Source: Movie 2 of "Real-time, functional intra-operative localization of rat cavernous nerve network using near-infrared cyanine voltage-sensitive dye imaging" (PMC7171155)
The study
The authors test whether a near-infrared voltage-sensitive dye (IR780 perchlorate) can be used during surgery to image the nerves serving erection around the prostate, in anaesthetised adult male Sprague-Dawley rats. The dye is designed to be quenched at polarised membranes and to fluoresce more on depolarisation.

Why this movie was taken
It is the in vivo test. Dye (1 mM) was put on the exposed prostate for 10 min, then rinsed off. The cavernous nerve was stimulated through bipolar electrodes (4 V, 16 Hz, 5 ms pulses). The protocol gives 1 min before, 1 min of stimulation and 3 min after, though one sentence says stimulation fell between 1 and 3 min. Left: white light (top) and fluorescence (bottom) views; CN, cavernous nerve; Pr, prostate. Right: F/F0, the fractional fluorescence change from the average of the first 0.5 min (black 0 to white 10%). Camera about 2 frames per s; printed clock 0 min 30 s to 4 min 58 s. Scale bars 1 mm.

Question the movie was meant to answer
Does dye fluorescence over the prostate and cavernous nerve change in relation to nerve stimulation, and if so where and when?

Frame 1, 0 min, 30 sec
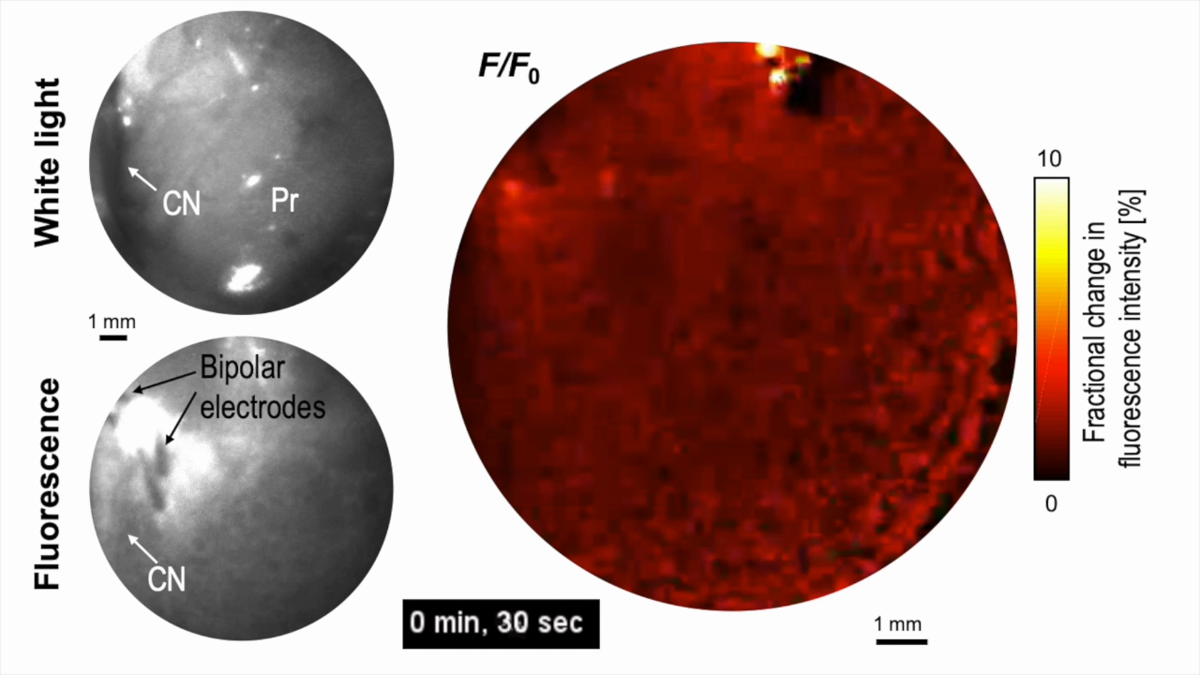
The cavernous nerve runs along the side of the prostate from the major pelvic ganglion toward the penis, as a single strand in the rat. It carries parasympathetic and sympathetic fibres, a mix of myelinated and unmyelinated axons that becomes mostly unmyelinated near the crura (PMC10744767); its nitric oxide release relaxes erectile smooth muscle. IR780, a lipophilic cation, should be drawn to polarised cells, crowd there and quench, then disperse and fluoresce on depolarisation (PMC8582490). The movie shows about one frame per second, so it cannot follow impulses at 16 Hz; any response would be a summed, slow change.

By the protocol the nerve is still unstimulated. F/F0 is low, about 1–1.5%, and nearly even across nerve and prostate, with no track marking the nerve. It is above zero although the baseline window has just closed, so zero on this scale is not exactly the resting level. Slightly higher spots near the electrodes are probably contact, movement or uneven dye. The strong raw fluorescence there shows dye load and illumination, not activity. The grainy far margin lies where raw signal is weak, so it is probably noise, and the paired bright and black patch at the edge suggests shifting glare.

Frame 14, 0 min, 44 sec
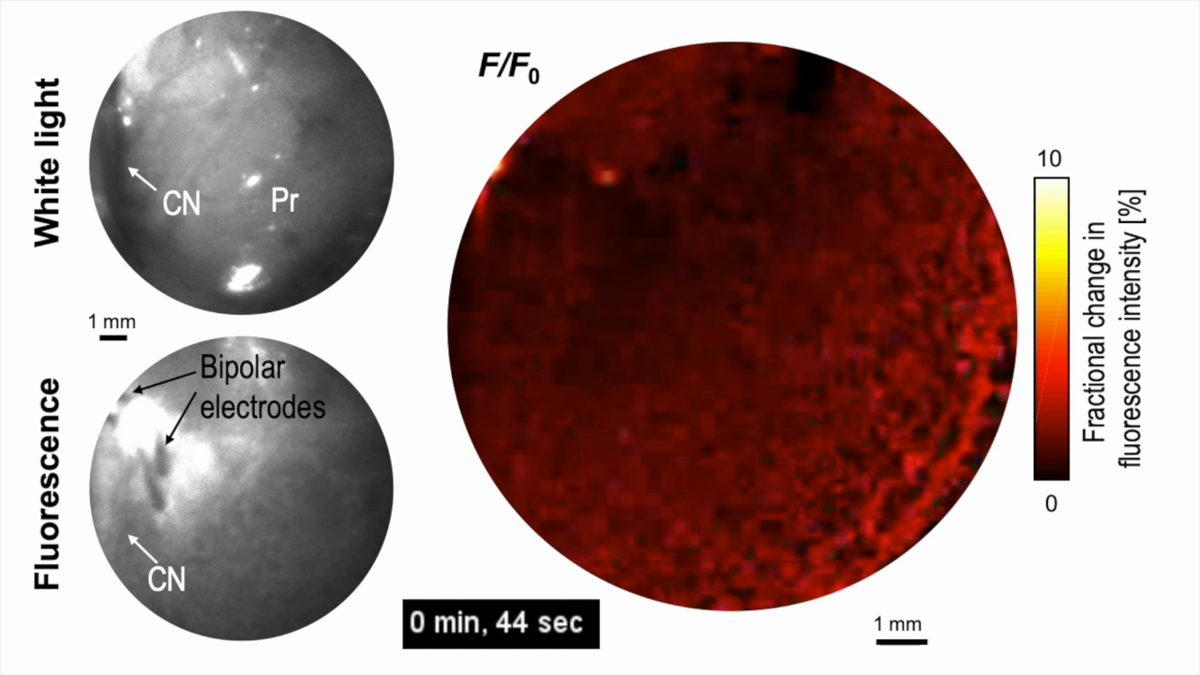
The unstimulated nerve and prostate remain at rest, with no sign of a travelling or spreading depolarisation. F/F0 over most of the gland and the nerve stays near 1–1.3%, and only the heavily stained tissue beside the electrodes sinks clearly, from about 1.4% to 0.6%. The cavernous nerve still shows no track of its own. A diffuse fall over heavily stained tissue fits bleaching or dye leaving the surface and moving deeper better than a change in nerve activity. Stronger quenching as cells hyperpolarise would also lower the signal, but nothing here calls for it.

A small rim of higher signal appears near the electrodes from about 39 s, peaks near 41 s and then shrinks. With stimulation not due until 1 min, this is probably tissue shifting against the metal, perhaps with breathing. The decline matters for what follows: the baseline itself drifts by up to about 1%, so a convincing nerve response must exceed that and follow the stimulus.

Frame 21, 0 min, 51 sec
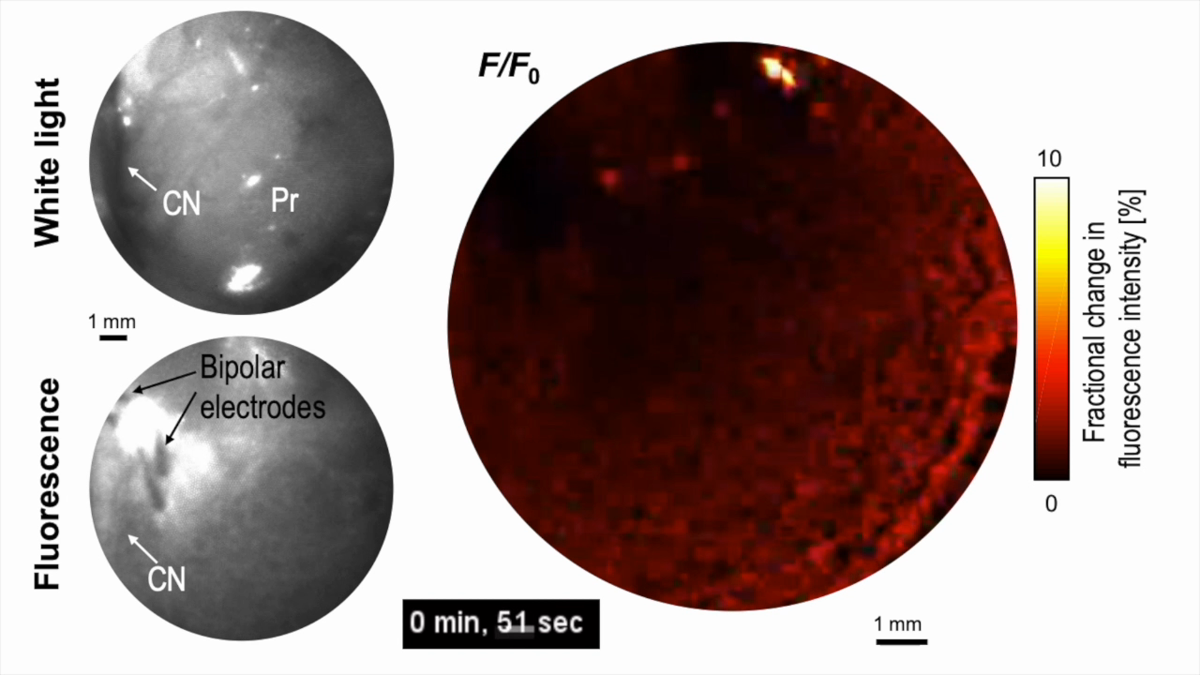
The prostate and cavernous nerve still show no sign of activation. Instead, the resting signal keeps sinking: F/F0 beside the electrodes falls from about 0.6% to 0.3%, over the adjacent prostate from 1.1% to 0.6%, and along the nerve from 1.0% to 0.6%. The far side slips least, from about 1.6% to 1.4%. The scale stops at zero, so any further drop there will be hidden in the map, although the raw view can still show it.

The fall is gradual and broad, and it does not single out the nerve, which argues against a change in axonal firing. Bleaching depends on light dose rather than dye load, so a larger fractional loss near the electrodes would suggest stronger illumination; dye clearing faster or tissue slowly shifting would also fit. Membrane hyperpolarisation cannot be excluded.

The rim of signal at the electrodes has gone, supporting contact or movement. A spot at the tissue's edge reaches the top of the scale, but it flickers beside a dark patch over reflective tissue, as moving glare would. By the protocol, stimulation is still about 9 s away.

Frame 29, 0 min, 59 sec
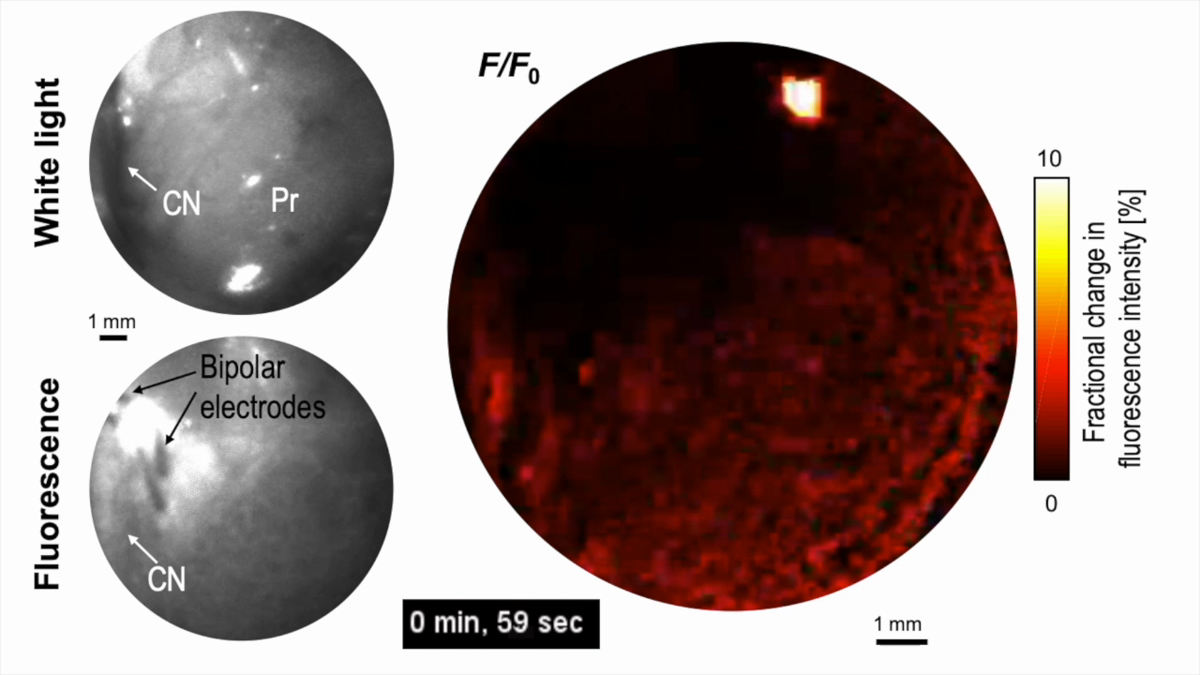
The cavernous nerve may be starting to respond, but the tissue and electrodes are also moving. Until 57 s the resting prostate only continues its slow loss of signal and holds still to within a few micrometres. At 58 s the raw fluorescence view shows the electrode shafts and nearby tissue begin to shift, and F/F0 follows one frame later. Short streaks along the nerve's labelled course then rise from about 0.5% to 2–3%, while the remaining prostate stays near 0.9%. F/F0 beside the electrodes, already almost zero, is now at the floor, and raw signal there falls about 3% in two frames.

Depolarised axons would release the dye's quenching and could produce the streaks. A simultaneous fall beside them is not expected from axonal firing, but stained tissue sliding under the light would give both signs at once. Bleaching would be too slow for this step. Motion begins about 2 s before the nominal start, so it is either clock imprecision or handling of the electrodes. A nerve response would have to persist and follow the nerve as stimulation continues.

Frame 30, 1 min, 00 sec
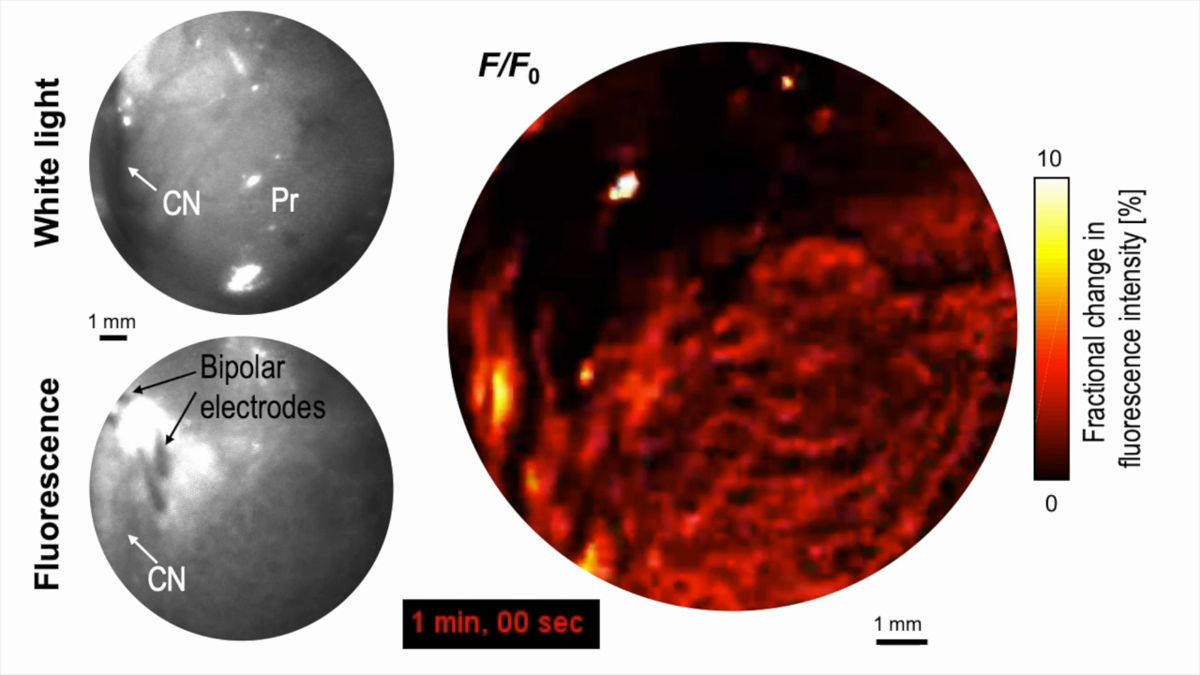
The cavernous nerve now gives the first signal that fits depolarisation during stimulation: the clock turns red at 1 min, probably marking stimulus onset, and F/F0 along its course climbs from 2–3% to about 6–8% in the strongest streak. The prostate rises less, from a mean near 0.9% to 1.5%, with arcs at 2.5–4%; on average that only regains what the drift had lost. Unmyelinated axons conducting near 1 m/s would cross this field in about 10 ms, so nerve and gland should appear to brighten together at this frame rate.

Movement is visible at the same moment. The electrode shafts are displaced by several tens of micrometres, the gland by roughly 30–50 µm away from the electrodes, and the nerve's strip by about 40 µm toward the gland. The gland's bright arcs beside dark gaps are what textured, stained tissue gives when displaced. Sliding the nerve image back removes only about a third of the streak's rise, so in-plane motion does not explain all of it; voltage, stretching, or a change in depth or illumination could supply the rest. Tissue around the electrodes stays near zero, apart from a new saturated spot that is probably glare.

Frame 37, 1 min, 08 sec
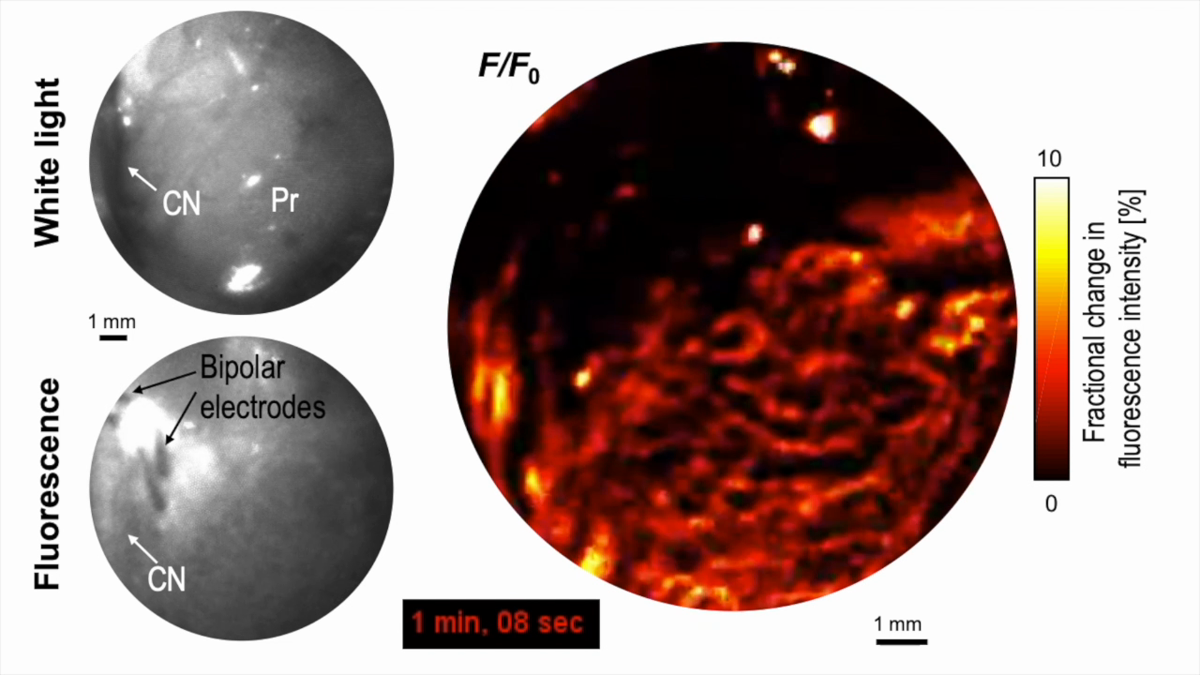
The cavernous nerve's signal persists through the first 8 s of stimulation, while the prostate's changes more slowly. Along the nerve, the strongest streak peaks near 8% at about 1 min 5 s and is near 6% by 1 min 8 s, as sustained firing might produce: each impulse is brief, but accumulating extracellular potassium could hold axons partly depolarised. The nerve's strip also stays displaced by about 40–45 µm, so persistence alone does not separate firing from movement.

Over the gland, arcs and a ring roughly 1 mm across hold at about 3–4% while the gaps between them darken to the floor, so the mean does not rise. The far margin climbs furthest, to about 5% in its brighter patches, mostly by 1 min 5 s. Gradual change over seconds fits a secondary gland response: isolated rat prostate contracts when its nerves are stimulated (PMC9333203). Rising ridges paired with falling gaps, over tissue that is visibly displaced, are what contraction or sliding would give without any voltage change. Tissue near the electrodes reads zero, but its raw fluorescence keeps falling, about 9% below the start by now, so the floor hides a real loss. Isolated saturated spots flicker like glare.

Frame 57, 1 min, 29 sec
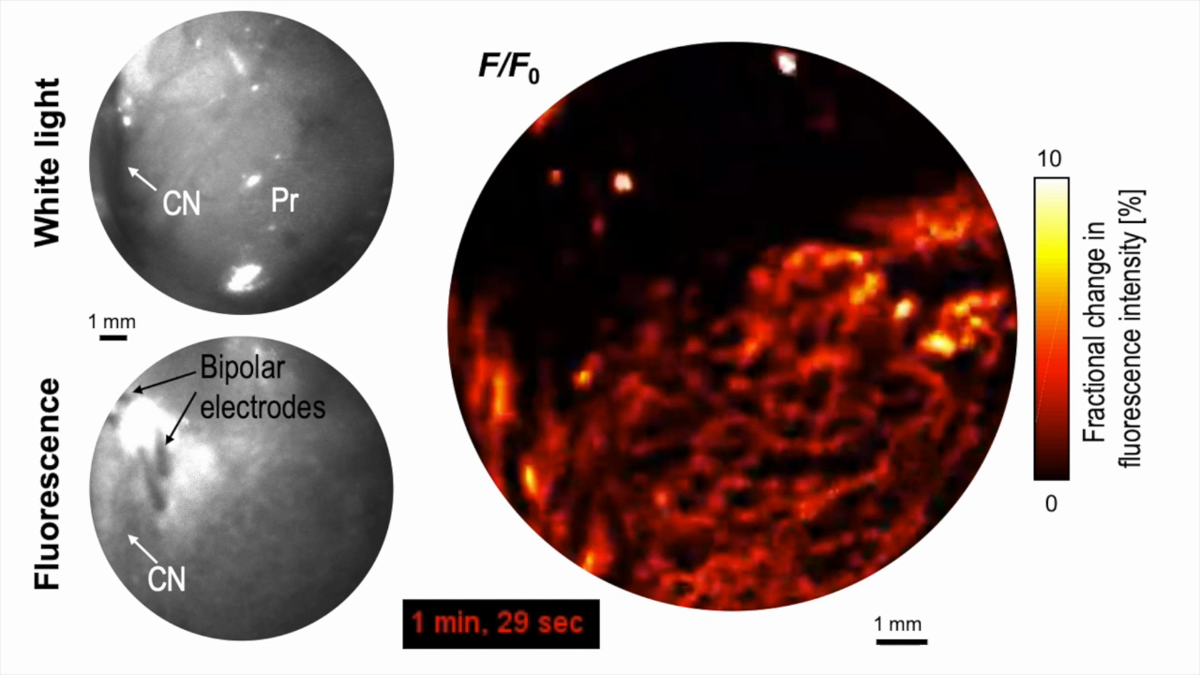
The cavernous nerve holds its signal through roughly the first 20 s of stimulation, then weakens although the stimulus continues. Its strongest streak stays near 6–7% until about 1 min 22 s and falls to roughly 5% by 1 min 29 s. Unmyelinated axons driven at 16 Hz could do this: sodium loading activates the sodium–potassium pump, which repolarises them, and some may stop conducting. But the nerve's strip is also sliding back, from about 43 to 32 µm of displacement, so relaxing tissue and dye loss compete with adaptation.

The prostate's mean eases from about 1.4% to 1.1%, while its border with the electrode zone rises from 1.6% to 2.2% and the far margin keeps patches near 5%. The ring and long arcs weaken but keep their places to 1 min 29 s, with only slow drift, so the pattern set at onset is largely maintained. It could follow lobules or ducts held in a displaced position by contracting smooth muscle, or by the electrodes; fixed nerve branches are not needed. Raw signal beside the electrodes has levelled off about 10–11% below the start, although the map shows only the floor.

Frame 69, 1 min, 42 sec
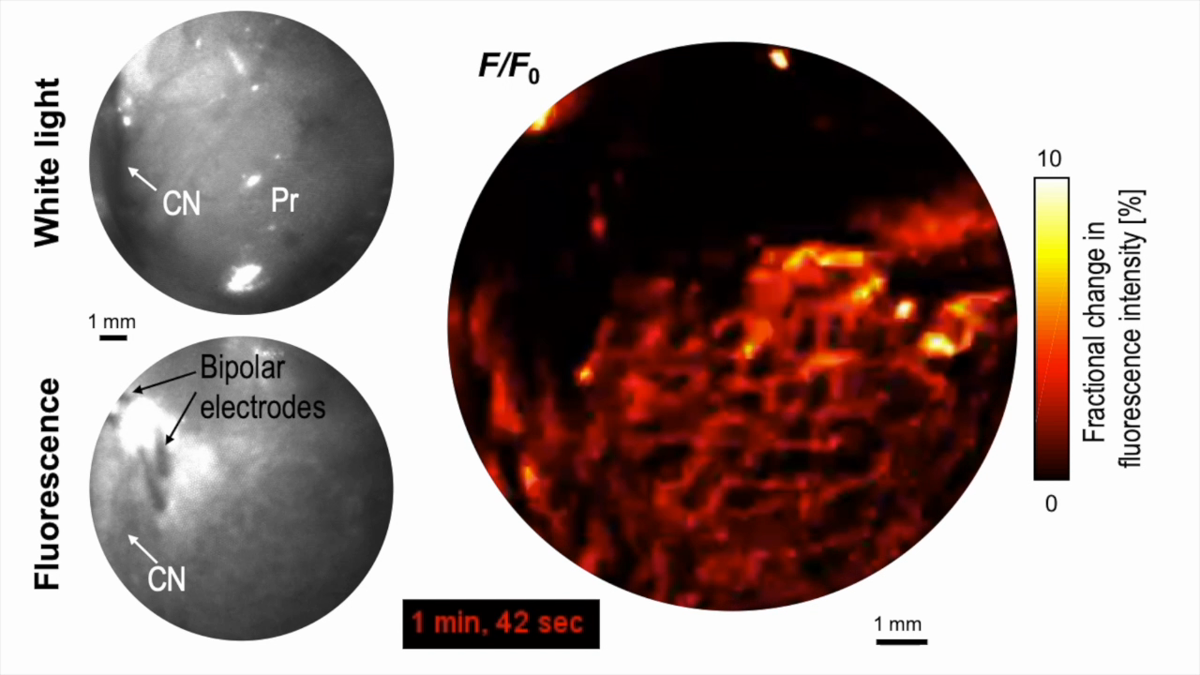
The cavernous nerve's signal keeps fading while the clock stays red, so stimulation is probably still on. Its main streak falls from about 5% to 3% by 1 min 42 s, and in the raw view its brightness is already almost back to the pre-stimulus value. Adapting axons, through pump activity or conduction failure, could produce this, as could dye loss. The nerve's strip slides back over the same seconds, from about 32 to 18 µm, so relaxing tissue explains part of the fade.

The prostate does not simply follow the nerve. Its mean stays near 1.1–1.2% and the far margin holds, but the gland bordering the electrode zone rises to about 5–6% along an arc. Uniform bleaching cannot explain that local rise, and raw fluorescence rises there too. The ring and long arcs now begin to break up into a different mesh as the gland creeps sideways by tens of micrometres, which a slow, nerve-driven muscle contraction could produce. A patch beside the electrodes at the tissue's rim also brightens, probably where tissue slides against the metal. Some blocky outlines at 1 min 42 s are probably compression.

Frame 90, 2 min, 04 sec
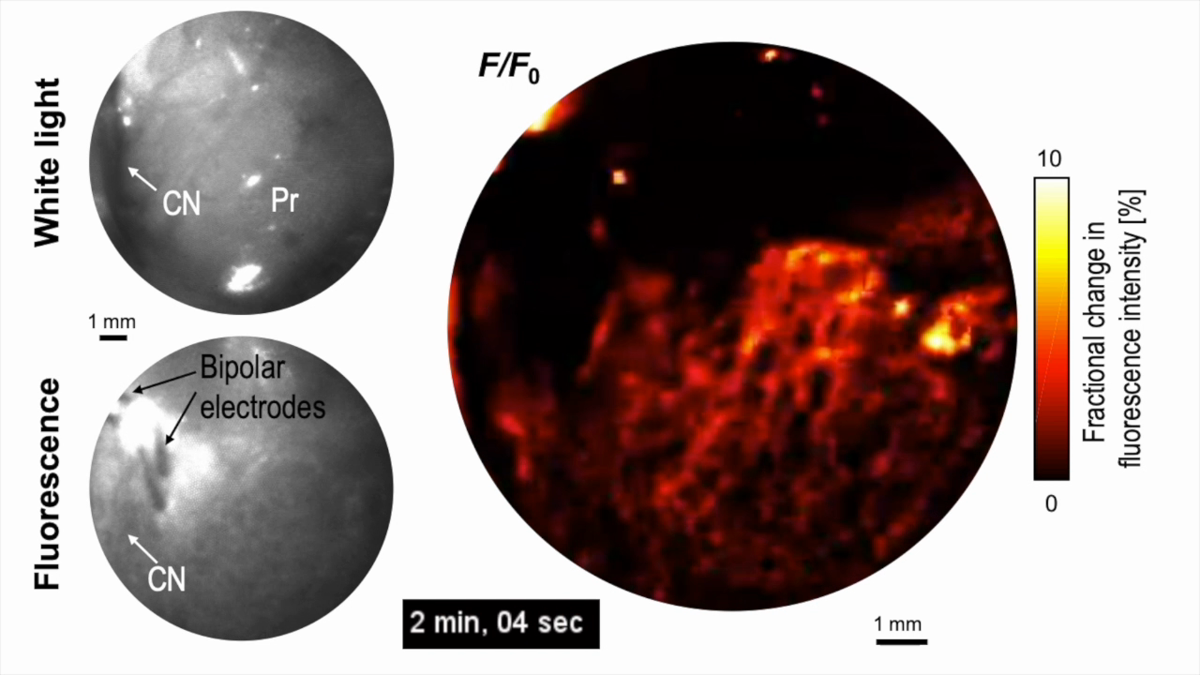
The cavernous nerve loses most of its remaining signal before its driven firing ends. The main streak drops from about 3% to 1–2% by 1 min 50 s, and raw brightness there falls below its pre-stimulus level while stimulation continues. The clock stays red to at least 1 min 59 s and turns white by 2 min 1 s, supporting one minute of stimulation rather than the 1–3 min version. Only streaks further along the nerve still reach 3–4%, and these slip to about 2–3% by 2 min 4 s. In vesicles IR780 half-responds in about 0.13 s (PMC8582490), so slow dye release is a poor explanation for a lingering signal; potassium clearance or displaced tissue could supply it.

The prostate responds to the offset mechanically. Its mesh had already changed into oblique strands during stimulation, and it shifts again as soon as the clock turns white, with the gland sliding back by roughly 10–25 µm within about 4 s. That fits a contraction released with its nerve input, although electrodes or directly stimulated muscle relaxing would look similar. The border with the electrode zone stays near 5% in its brighter strands, while the dim band beyond it fades to about 1–1.5%.

